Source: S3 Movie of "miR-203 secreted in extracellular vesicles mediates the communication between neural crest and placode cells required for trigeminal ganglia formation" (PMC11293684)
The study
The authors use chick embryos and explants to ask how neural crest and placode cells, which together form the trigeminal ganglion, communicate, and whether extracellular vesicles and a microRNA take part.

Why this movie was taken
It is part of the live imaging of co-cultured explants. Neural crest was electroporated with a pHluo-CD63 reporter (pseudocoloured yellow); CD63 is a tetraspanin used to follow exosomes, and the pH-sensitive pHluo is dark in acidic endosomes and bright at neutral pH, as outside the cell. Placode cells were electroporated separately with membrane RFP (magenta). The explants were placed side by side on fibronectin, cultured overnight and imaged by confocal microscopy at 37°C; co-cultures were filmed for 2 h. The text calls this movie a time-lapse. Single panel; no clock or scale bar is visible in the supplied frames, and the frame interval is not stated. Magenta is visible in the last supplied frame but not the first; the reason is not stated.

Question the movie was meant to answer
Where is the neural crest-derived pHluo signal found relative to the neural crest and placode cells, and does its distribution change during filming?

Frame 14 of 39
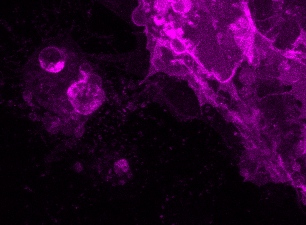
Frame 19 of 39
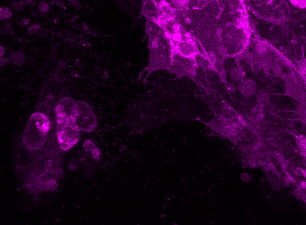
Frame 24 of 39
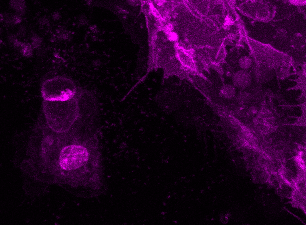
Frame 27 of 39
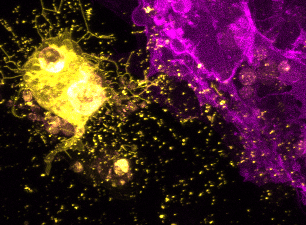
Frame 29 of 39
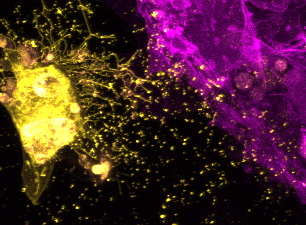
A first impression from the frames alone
Bodies within crest are bright for pHluo as well as RFP, so they may sit in non-acidic or cell-in-cell compartments. Seen: both bodies travel with the cluster, and their dense parts are bright in pHluo-only frames too (2, 5, 11, 13) and pale in the merge. A CD63-lined ring surrounds one at 39. Known: pHluo is quenched in acidic compartments. Inference: if this signal truly belongs to the bodies, mature acidic phagosomes are unlikely. Early or stalled phagosomes, entosis-like cell-in-cell structures, or bodies draped on the surface fit better. This would be placode-to-crest exchange, opposite to the direction under study. Saturation and crest signal above or below the bodies could mimic it.

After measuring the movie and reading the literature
Two-coloured crest bodies may be crest's own
One filmed neural crest cluster holds large bodies that glow in both colour channels, but the red channel also picks up crest-made deposits and the yellow is clipped, so this movie cannot show that placode material entered the crest or how acidic the bodies are.

What could not be tested comes first. There is no crest-only control, no independent placode label, no unclipped stack and no pH marker for this cluster, so where the bodies come from and how acidic they are remain unknown.

What is seen is sound. In the one crest cluster filmed, a red-rich region, usually two bodies of roughly 10-22 µm, is present at 13 of 13 time points and moves with the cluster. Yellow is at display maximum over 74-94% of it and 12-27% of the rest. In the authors' z-stack of this field, a nucleus-like zone stays dark in slices where the bodies are fully saturated, and side views put the bodies within the yellow outline. The yellow is therefore probably local to them.

The first reader's inference assumes red means placode membrane. That fails: on bare substrate, red follows crest-made deposits at r=0.63-0.73 at all 13 time points, and a six-pixel shift abolishes it. Methods describe one pHluo construct, pHluo-CD63-mScarlet, whose cloning primers appear to retain the red tag (my sequence reading). Bleed-through is the other possible source. Body margins are redder for their yellow than deposits, which argues against bleed-through alone, although I selected bodies by their red and so inflated that ratio.

One nearly unclipped crest cell in S2 has 6-7 vesicles per slice brighter than their surroundings in yellow, with about three times the red/yellow ratio. One crest cell in S1 also has dual-bright bodies. S5 is equivocal: its red areas are clipped, and one crest object has almost none. So the pattern is clear in two of three independent movies, one cell each.

The paper reports crest compartments that are red-only or dual-coloured with this construct, and its originators saw engulfed deposits turn from dual to red within minutes. I favour, at about even odds, crest-owned vacuoles or ingested or dying crest material. A dual-bright fragment touches the cluster, but it disappears and reappears before it is last seen separate at t10, so uptake is not shown.

The S2 vesicles are not fully quenched, which gives the first reader's pH idea slight support; their extra red points the other way if one reporter makes both colours. For the S3 bodies, clipping leaves pH open. An engulfed placode cell is possible at about one in five, but a placode origin held in a non-acidic vacuole is less likely still. Fig 5D prints these bodies without comment.

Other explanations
1. Engulfed placode cell or fragment in an early, stalled or entosis-like vacuole (about 20%). For: cell-sized, rim-and-cap form, red excess, inside the cluster outline. Against: no entry filmed (bodies present at t1); red is not placode-specific; 0 of 13 time points show a body that is red without yellow, though crest membrane round it would also give yellow.

2. Bleed-through of very bright pHluo as the whole cause (about 15%). For: constant deposit ratio. Against: body-margin pixels too red for their yellow and S2 vesicles at about 0.6, both with red-based selection. Nonlinear display scaling could contribute.

3. Autofluorescent yolk or dead material, or nuclear GFP inside an engulfed cell (about 12%). For: round debris elsewhere also has a raised ratio; some placode nuclei in S2 are faintly yellow (25 against 2.6). Against: that signal is faint and the bodies clip. Whether the placode vector carries nuclear GFP was not verified.

4. Bodies outside, or yellow only from above and below (about 3%). Against: XZ views and the dark zone in the same slices.

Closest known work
Nearest, opened: PMC7190671, origin of pHluo_M153R-CD63-mScarlet. Same: red in acid, dual colour at neutral pH, engulfed deposits turning from dual to red in 2-11 min (median 7). Differs: HT1080 cells and small deposits, not 10-20 µm bodies in chick crest.
PMC11293684 (opened): dual and mScarlet-only crest MVBs in Fig 4F; the large bodies are printed in Fig 5D without comment.
PMC9270958 (opened): chick cranial crest takes up a nearby migrasome and is described as macropinocytic; no pH reporter, placode or cell-sized body in the passages read.
PMC7822940 (abstract opening only): entotic vacuole pH stable around live inner cells, then drops sharply.
What is left as new: only the size of the dual-coloured bodies, with origin unknown.

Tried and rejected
Yellow only from overlying crest: disfavoured by mid-depth slices, less clearly at z5 and z17. Pure bleed-through: disfavoured as sole cause, not excluded, because bodies were selected on red. Magenta as a placode-only marker: rejected by deposits and a shift control. Reading pH in body cores: impossible, clipped. The first cluster mask was unrestricted in x and is not used for body values. S5 repeat: not clear (one crest object 0-5 red pixels, red areas in others clipped). Literature searches on crest phagocytosis and crest-placode cell-in-cell found no match; a limited search.

